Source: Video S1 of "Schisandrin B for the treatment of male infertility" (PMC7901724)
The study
The authors test schisandrin B, a compound from the traditional prescription Wuzi Yanzong-Pill, in Balb/c mice with oligoasthenospermia (few and poorly moving sperm). Oral treatment lasts 2 weeks; sperm number, sperm movement, testis tissue and fertility are then examined.

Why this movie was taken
It is one of five videos (S1–S5) of sperm from the mouse cauda epididymidis, recorded with a Suiplus automatic semen analysis system. The five groups are normal mice, untreated model mice, and model mice given testosterone propionate, Wuzi Yanzong-Pill or schisandrin B. The caption does not say which group this is; by the order in which the groups are listed, S1 is probably the untreated normal mice, but this is unsure. Single panel; sperm look bright on a dark background. No fluorescent marker is mentioned. The small round bright objects are not identified. No clock or scale bar is visible, and frame interval and magnification are not given.

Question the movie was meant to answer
How many sperm are in the field, and how do they move, if at all?

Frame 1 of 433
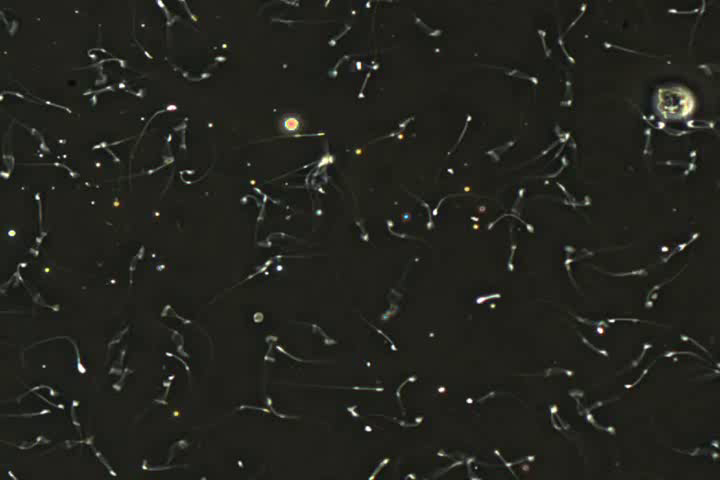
These are mature mouse sperm released from the cauda epididymidis, where sperm are stored after gaining the capacity to swim. Each cell carries compact DNA in its head and drives itself with a flagellum. Mitochondria wrap the midpiece, and along the axoneme dynein motors burn ATP, made by these mitochondria and by glycolysis in the principal piece, to slide microtubule doublets and bend the tail. In mouse sperm generally, bicarbonate-stimulated cAMP and calcium entering through CatSper tune this beat. The assay asks how many sperm the epididymis delivers and how well their flagella propel them; this sample is probably the untreated normal group, though the caption does not confirm it.

The sperm supply here looks plentiful: roughly a hundred or more cells fill the field, some crossing or clustered. Light scatter makes heads and midpieces bright, while the thin distal tails fade out. Flagella range from nearly straight to strongly curved, as they would if caught at different beat phases, but a bent tail can also be immobile. Many cells have faint doubled heads or midpieces, probably two moments blended together, which hints at movement; sharp, single outlines may be slower or still cells. Later frames must test this. The large granular round body could be a non-sperm cell, and the smaller round bodies remain unidentified.

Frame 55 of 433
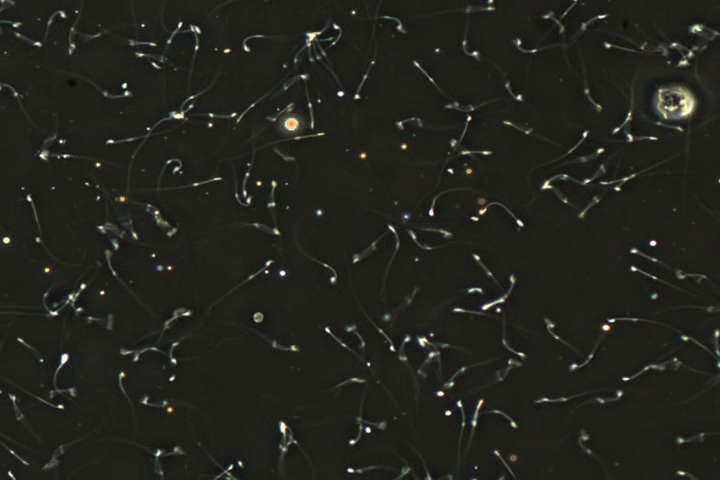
Most of these sperm are vigorously motile: their flagella produce enough net thrust to reshuffle the population while the large granular body and many small round bodies hold position, so bulk flow cannot explain the movement. The doubled outlines noted earlier fit this rapid beating.

Motility is mixed, however. The straight sperm beside the bright sphere keeps its place and shape, so its axoneme is probably inactive. A tightly hooked sperm nearby keeps its hook but turns clockwise through about half a circle, gaining little ground. A bright-headed cell toward the left also turns clockwise, about two-thirds of a circle, moving slowly at first and faster later, always toward the inside of its bowed flagellum. Dynein evidently works in both, but a beat biased to one side probably spends the thrust on turning; in mouse sperm that do not roll about their long axis, such a beat gives circular paths (PMC4354980).

Several sperm joined near their heads travel steadily as one cluster past the sphere, heads first with tails splayed behind. Sticky head surfaces probably hold them together, and the group covers ground about as fast as a typical single swimmer here, so joining carries no obvious cost. Numbers stay high as swimmers enter and leave.

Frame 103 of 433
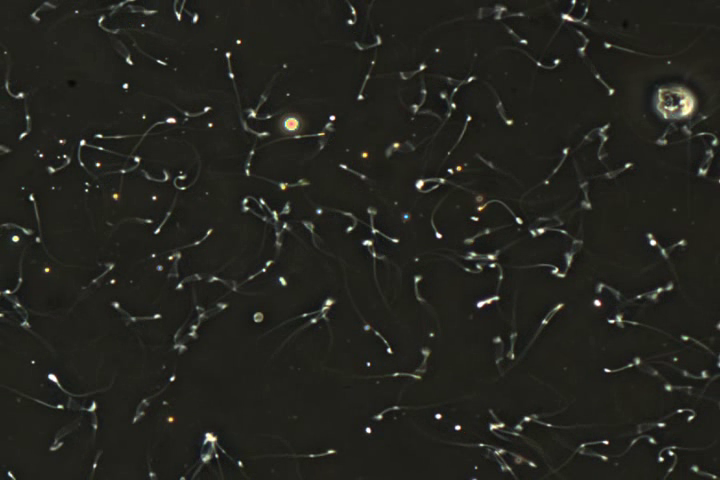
The sperm continue to turn chemical energy into forward swimming: most change position within a few frames, while the granular body and several motionless sperm stay put. Some small round bodies shift slightly in separate directions, probably pushed by passing cells or stirred by flagella rather than carried by a common current.

Joining at the heads does not stop propulsion. The cluster near the sphere leaves the field, a second advances steadily and a third enters from the lower edge, each leading with its joined heads while the tails trail, so the tails push roughly together.

The bright-headed sperm toward the left keeps swimming clockwise and now makes almost a complete circle, so its head travels several times farther than its net gain. A persistent bend to one side would produce this. The arched sperm right of centre keeps its curve throughout, consistent with an inactive or rigor-locked axoneme. Thus motility remains high but uneven, with no obvious loss of cells.

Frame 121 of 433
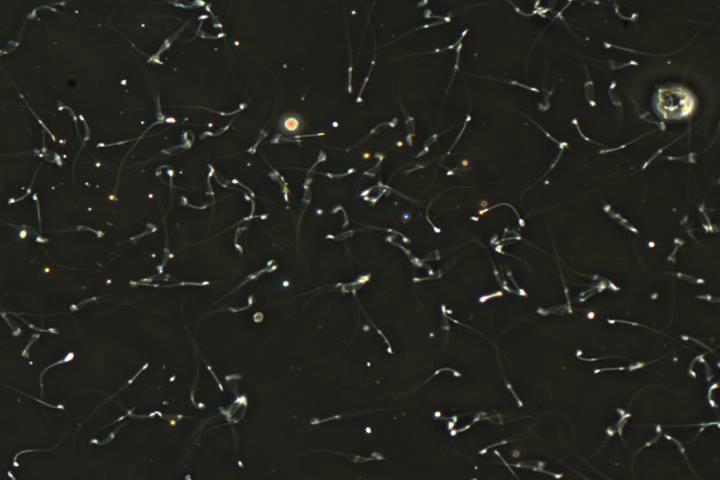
Propulsion is now easiest to compare between single and joined sperm. A lone sperm below the central cluster swims head-first, almost straight, with its tail trailing. The central cluster and the one that came in from the lower edge also advance heads-first, but each covers only about two-thirds to three-quarters of that distance. One fast cell is thin evidence for a cost of joining. In the central cluster, the tails repeatedly splay and gather while the joined heads swing round to a new heading; uneven beats probably steer the group.

Near the centre, a pair joined at the heads makes the contrary case. Its two midpieces bow apart into a ring, close and bow apart again, while the heads lead steadily and nearly as fast as the lone swimmer. Bends that mirror each other would cancel sideways push and leave forward thrust.

The bright-headed sperm at the left swims on around its clockwise arc, turning through about a right angle and covering roughly a third of the lone swimmer's distance. The straight sperm just beyond the central cluster and the arched one right of centre remain still, so dynein-driven beating probably fails in only a minority.

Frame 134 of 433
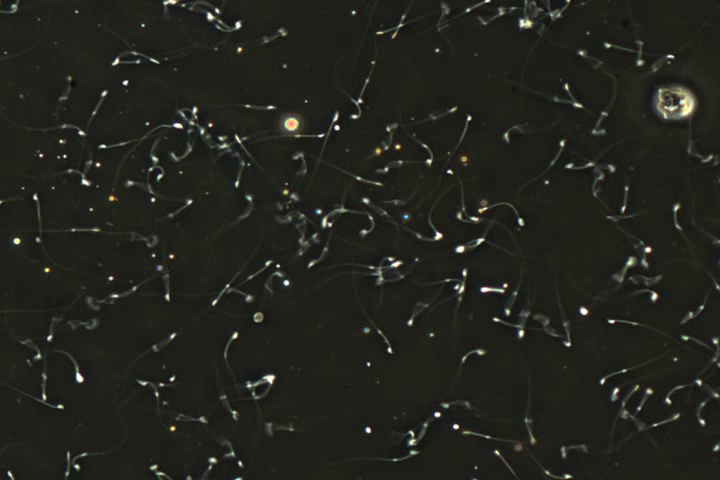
The sperm keep up sustained propulsion, and joining at the heads costs little. The central cluster and the lower-left one both advance heads-first with tails trailing, at almost the same pace. Each covers nearly the distance of a lone sperm swimming steadily along the lower part of the field, and more than another single cell to the right of centre, whose midpiece bends alternately as it creeps along. Group speed therefore overlaps that of single cells, probably depending on how well the tails align.

The bright-headed sperm at the left completes a second clockwise circuit, with its head heading from right to down and its tail swinging round behind. It turns toward the inside of its bow as before, so this is the same circling beat rather than a new manoeuvre.

The arched and straight sperm, like the granular body, stay fixed, so motility remains high but unequal.

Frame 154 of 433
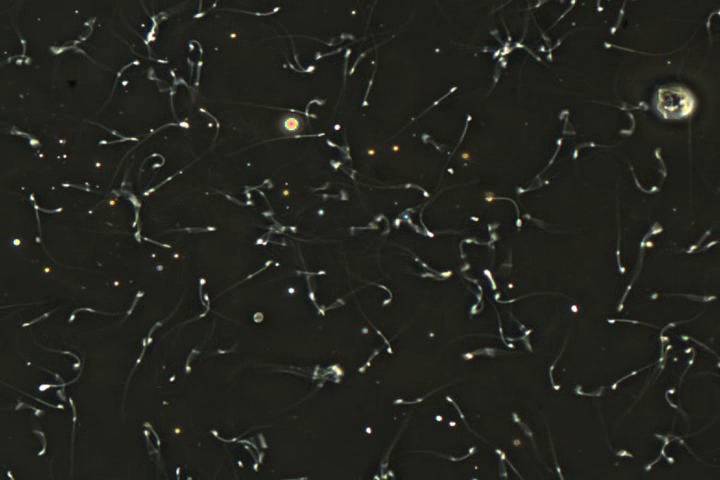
The flagella are moving more than the sperm themselves, because their strokes also push on what lies around them. The bright rod-shaped body right of centre, unidentified and perhaps a fragment, lies still at first, then turns from nearly level to steep as beating cells crowd past. The arched sperm above it tilts slightly too, without changing its curve, probably pushed in the same way. The straight sperm near the lower centre does not budge even when a swimmer crosses directly over its head, so it is probably stuck to the glass; adhesion may therefore immobilise it as well as, or instead of, failed dynein activity.

Tail alignment now looks important for joined sperm. The lower-left and central clusters, tails trailing together, keep advancing heads-first, the lower-left one farthest. A star-shaped knot near the upper right, its cells pointing several ways, covers roughly half that distance, as expected if opposing thrusts cancel. The bright-headed sperm at the left turns through another quarter-circle clockwise, gaining about as much ground as the knot; its axoneme propels it, if inefficiently.

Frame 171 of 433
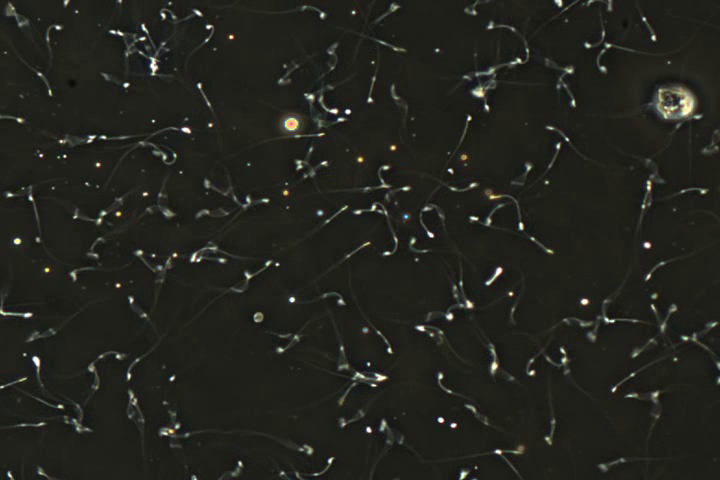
Swimmers cross over inert sperm without rousing them. Just above the rod-shaped body, one sperm lies in a smooth curve with its head still; another sperm swims over its tail and for a few frames the two outlines combine into a tight loop. The crossing cell has its own head and travels on, leaving the same curve behind. The nearly straight sperm near the lower centre also keeps its position and shape, and the arched one beside the curved cell keeps its bend while tilting slightly as a swimmer crosses it. Inactive motors, with or without adhesion, are likely in all three.

Free cells keep swimming. The lower-central cluster advances steadily heads-first, covering nearly as much ground as a lone sperm approaching from its right. The star-shaped knot now progresses as far as that cluster, so splayed tails need not slow a group. The bright-headed sperm at the left continues its clockwise arc and advances about half that distance: its motor works, but its thrust goes into turning. The rod tilts past upright yet barely shifts, probably nudged by passing flagella.

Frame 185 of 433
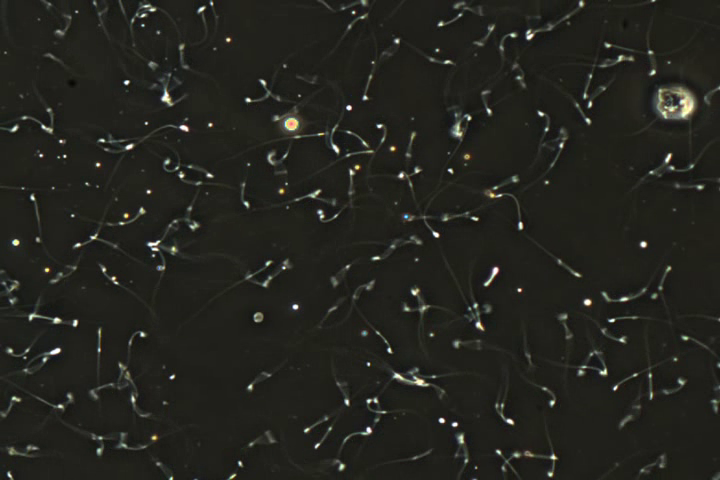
Joined cells keep pace with free ones. The upper-left, lower-central and star-shaped upper-right clusters each advance steadily about as far as a lone, nearly straight swimmer leaving the arched cell behind. The star-shaped knot is thus not consistently slowed by cancelling thrusts; its tails may now push more nearly together. A smaller group near the rod progresses less as other sperm overlap it; some later separate, so contact alone need not bind cells.

The curved sperm above the rod-shaped body is crossed again, by cells heading to the left, yet its own flagellum holds the same smooth arc and sends no bend along its length. Its axoneme is therefore probably inactive. The arched sperm beside it keeps its bend, and the straight one near the lower centre neither bends nor moves.

The bright-headed sperm at the left covers roughly half the lone swimmer's distance while turning through about another quarter-circle in the same direction.

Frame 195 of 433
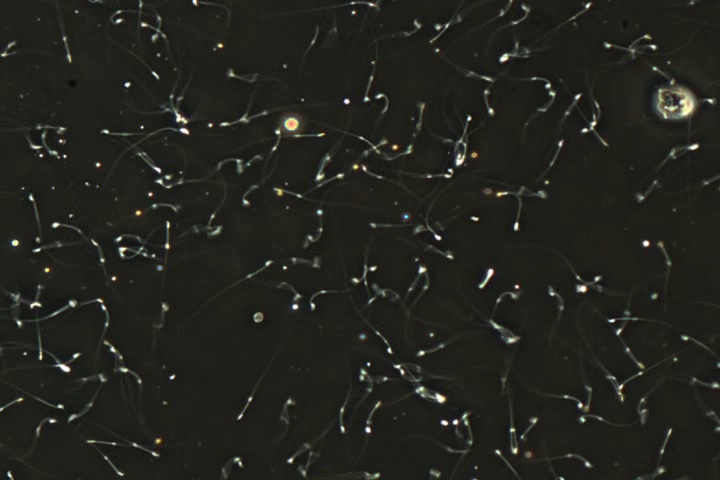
Alternating flagellar bends carry free sperm forward while yawing their heads. A lone sperm below the rod-shaped body travels head-first on a wavering path, its midpiece flexing to one side and then the other before straightening. This fits dynein activity switching between opposite sides of the axoneme.

The joined group beside the rod now nearly matches that cell. Its heads stay together and lead while the midpieces splay and regroup, and the lower-central cluster follows only a little behind. The lesser progress noted earlier near the rod was therefore temporary, probably reflecting how well the tails push together.

The curved sperm above the rod keeps its arc while another sperm swims head-first across it, briefly lending it the look of a hook. The straight sperm near the lower centre also holds its shape, and the arched one tilts further without bending, so all three flagella probably remain inactive. Motile cells still predominate.

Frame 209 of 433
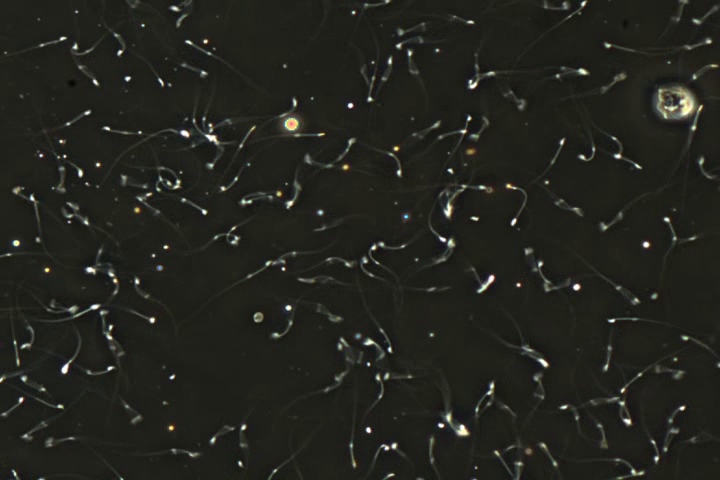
Flagellar force is converted into travel very unequally. The bright-headed sperm at the left now pivots almost on the spot: its heading turns by more than a right angle, in the same clockwise sense, while the head gains almost no ground. Its motor clearly works, so its progress is episodic, and brief adhesion of the head, added to the one-sided beat, becomes plausible.

Free cells lose less effort. The group below the rod and the lower-central cluster advance heads-first about as far as a lone sperm near the lower centre, which flexes its midpiece as it goes. The knot from the upper right swims down beside the curved sperm above the rod, yet that cell keeps its arc. The arched sperm next to it swings toward the vertical without changing its bend, probably dragged or pushed by its neighbours, and the straight sperm near the lower centre does not move. All three still point to inactive flagella.

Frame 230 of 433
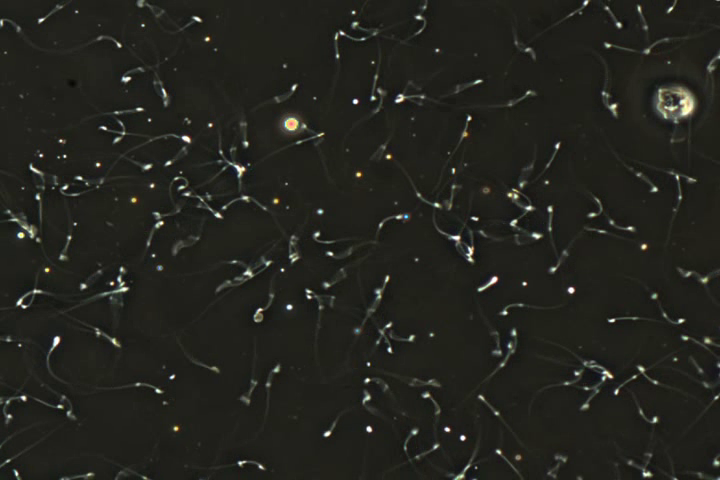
A pair of sperm joined at the heads shows that strong, mirrored bending can still drive good progress. At the left, its two midpieces bow apart into a ring, close and bow apart again, beat after beat, while the heads gain ground steadily. The nearby bright-headed sperm covers only about a third of that net distance: its head traces a clockwise arc and ends pointing nearly the opposite way. Dynein works in both, but a single flagellum biased to one side spends its thrust on turning, whereas two facing each other probably cancel the turn. In mouse sperm filmed elsewhere, attachment likewise stops rolling, and a head-joined trio progressed faster than a single cell (PMC4354980).

Other groups advance steadily too. A star-shaped cluster at the upper left and a bundle passing the head of the curved sperm each travel about half to two-thirds as far as the pair. As the star swims toward the straight sperm beside the bright sphere, that cell's flagellum begins to swing while its head stays put, so it is probably dragged by the star rather than beating.

The arched sperm near the upper-left cluster and a straight one at the left edge hold position and shape, consistent with inactive axonemes. The rod keeps its angle after the overlapping swimmer leaves, supporting passive nudging earlier.

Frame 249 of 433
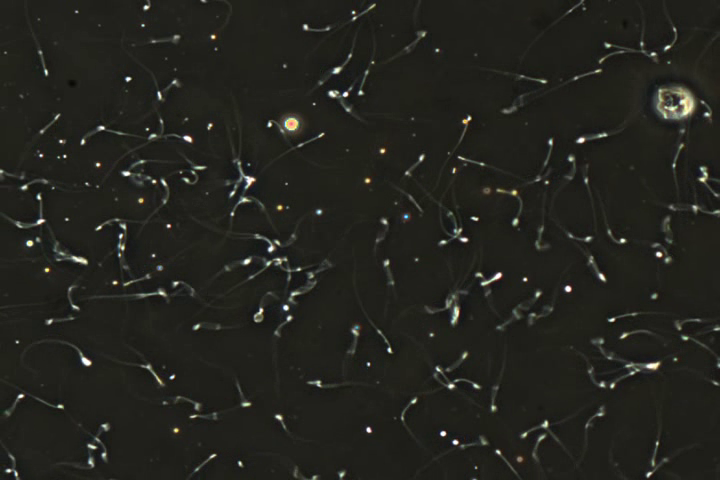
The upper-left star-shaped cluster stops when its heads meet a second, facing group. It had been swimming steadily toward the straight sperm beside the bright sphere; then a pair joined head to head, with tails spread to either side, links up in front of it, and the star halts with its tails still beating. Opposing thrust or entanglement could explain the stop, as could sticking to the glass; in another rodent, cells in head-to-head aggregates also push against one another (PMC4123693). The straight sperm's flagellum has swung further round with its head in place, probably dragged.

The bundle passing the rod, its tails trailing together, meanwhile advances heads-first about as far as a pair joined at the heads near the bright-headed sperm.

The bright-headed sperm itself swings by more than a right angle along one smooth clockwise arc, always toward the inside of its persistently bowed flagellum, covering about two-thirds the net distance of that pair. Because the head advances at nearly every step, adhesion is not needed to explain the turn here; an axoneme bending mainly to one side is enough.

A hooked sperm nearby keeps its curl and shifts only slightly. Arched and curved sperm elsewhere stay rigid, so inactive flagella remain likely there.

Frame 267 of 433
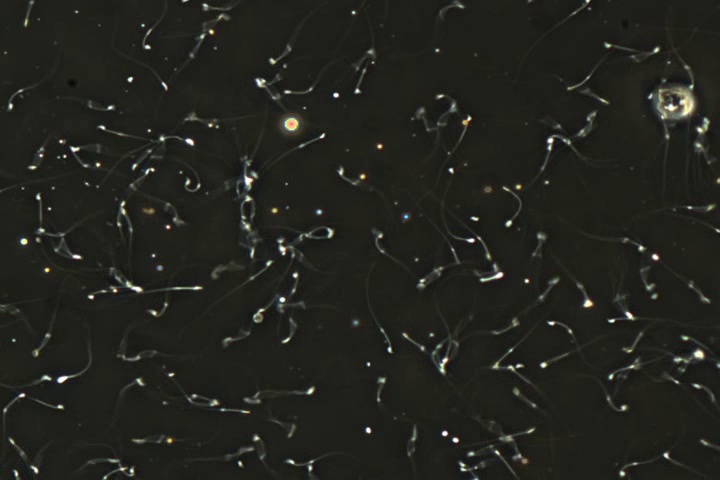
These sperm do mechanical work on what they meet, and the outcome depends on whether the obstacle is free. Right of centre, a small round body lies still until a sperm swims down to it head-first; the body then travels just ahead of, or stuck to, the head. Flagellar thrust can therefore displace free particles, supporting the earlier guess that swimmers nudge these bodies.

A neighbouring sperm advances until its head reaches a motionless cell lying across its path, then almost stops although its midpiece still changes angle. Its motor is probably intact and its travel blocked, by obstruction or adhesion.

The bright-headed sperm at the left continues around the same arc, again toward the inside of its bowed flagellum, reinforcing the case for a one-sided beat. Elsewhere the central and lower-right bundles progress heads-first, while the upper-left star-shaped cluster remains stalled. The rod barely moves, and rigid sperm keep their shapes, so propulsion remains common but uneven.

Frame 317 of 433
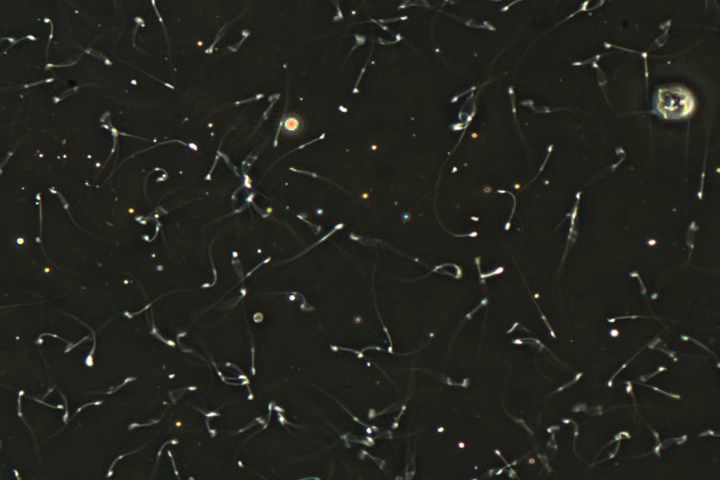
The bright-headed sperm at the left now shows what a one-sided beat costs. Its head swings from heading left through up and right to down, always toward the inside of its bowed flagellum, so it has almost circled back and ends only about a third of its path length from where it began. Its dynein clearly delivers thrust, and steering wastes it. An axoneme biased to one side is the likeliest cause, though the asymmetric mouse head near the glass could contribute.

Straight swimmers keep the gain. A bundle at the lower left travels steadily heads-first, and a lone sperm leaving its vicinity for the centre covers nearly the same distance, again showing no fixed penalty for joining. At the end, the bundle's midpieces bow apart. The upper-left star stays in place while its tails rearrange, so it is probably anchored or pulling against itself.

The small ring-shaped body holds as swimmers cross it, so it is probably stuck, unlike displaced particles. The arched and straight sperm remain rigid.

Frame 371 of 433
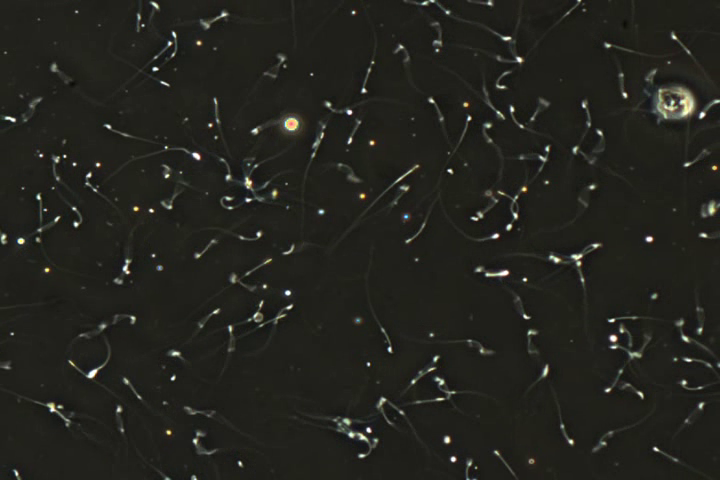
The bright-headed sperm at the left completes another clockwise circle and ends close to where it began this interval, always turning toward the inside of its bowed flagellum. It has now made about six circuits since the start, each lasting roughly 50 to 70 frames and all in the same direction, so the bias is stable rather than due to chance collisions. In mouse sperm, a lopsided beat combined with failure to roll gives such circles, and the cheek kept uppermost sets their direction (PMC4354980); loss of the kinesin KIF9 makes most sperm bend mainly to one side and swim in circles (PMC7136151). Raised calcium or a flexed neck could also contribute; this movie cannot separate these causes.

The lower-left bundle instead moves steadily heads-first across the lower field, its tails trailing. Another group leaves the rod and covers similar ground over the later part of the interval, while the rod, now nearly level, stays behind. The upper-left star only rearranges its tails, as expected if anchored or pulling against itself. The straight sperm whose flagellum had led into the star now swings clear of it while its head stays in place, with no beat of its own visible, so it is probably being moved by its neighbours.

The arched sperm's head end shifts slightly as another cell crosses, with no travelling bend, so this is probably a passive push. The ring-shaped body again resists passing swimmers.

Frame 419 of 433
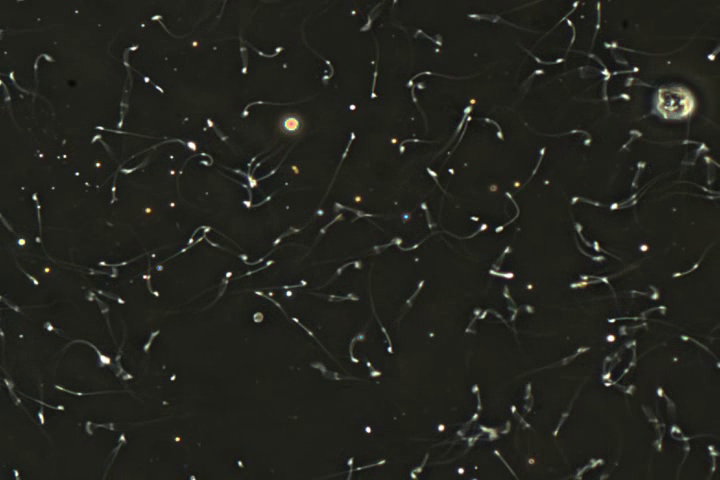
Joined sperm keep generating shared thrust, so sticking together still does not stop travel. The lower bundle crosses steadily to the lower right with its cells in close contact, although its tails spread at the end. A second group enters near the right edge and moves about as far toward the rod; it passes over a small round body that shifts only slightly, so contact does not always carry particles along. Nearby, a three-armed group soon gives way to separate-looking cells, suggesting that some contacts are brief, though crossing cells could mimic this.

The straight sperm beside the bright sphere, its head fixed since the start, now comes loose: it slides sideways by about a midpiece length, still without a bend of its own, after other swimmers have crossed or run along its tail. An inert cell can thus be moved by its neighbours.

The upper-left star only rearranges its tails, supporting anchorage or opposing thrust. The bright-headed sperm turns again within a small area and ends close to where it began, as expected if its one-sided beat persists.

The arched sperm beside the star shifts slightly without changing its curve, probably pushed passively. The other arched cell and the straight one near the lower centre stay rigid. Sperm numbers and motility show no clear decline.

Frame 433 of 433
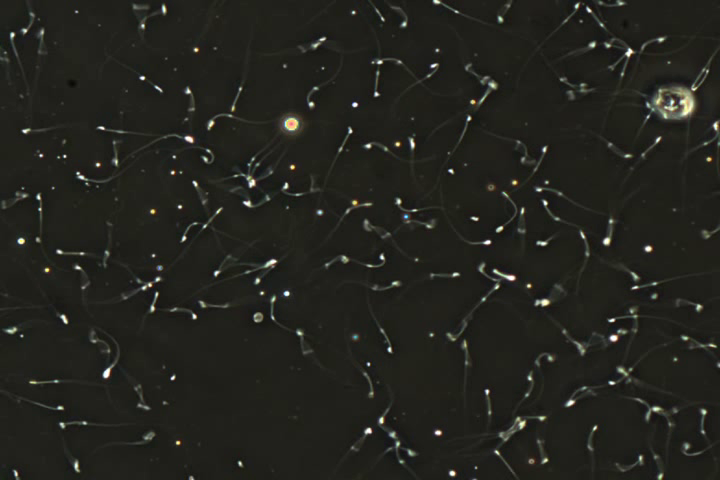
A pair of joined sperm near the right edge shows how easily shared thrust clears obstacles. At first it lies against a neighbouring cell and the outlines together form an open ring; the pair then pulls away down and left, its midpieces narrowing and widening as the joined heads lead, while the neighbour's head stays behind. It moves at least as fast as most single swimmers here, so joining again carries no obvious cost. Beside the granular body another pair keeps its two midpieces bowed into a ring and still advances.

A star-shaped knot near the granular body shifts even with its tails pointing several ways, while the upper-left star stays put. Splayed tails alone therefore need not stop a cluster, which makes anchorage, or the facing group it met, likelier causes for the stalled one.

The bright-headed sperm turns further clockwise, toward the inside of its bow, with little gain, closing its seventh circuit, so its one-sided bias persists to the end. The arched cell right of centre and the straight one near the lower centre remain rigid.

The sample thus ends with abundant, mostly motile sperm and a still minority, compatible with normal mice but not proof of the group.

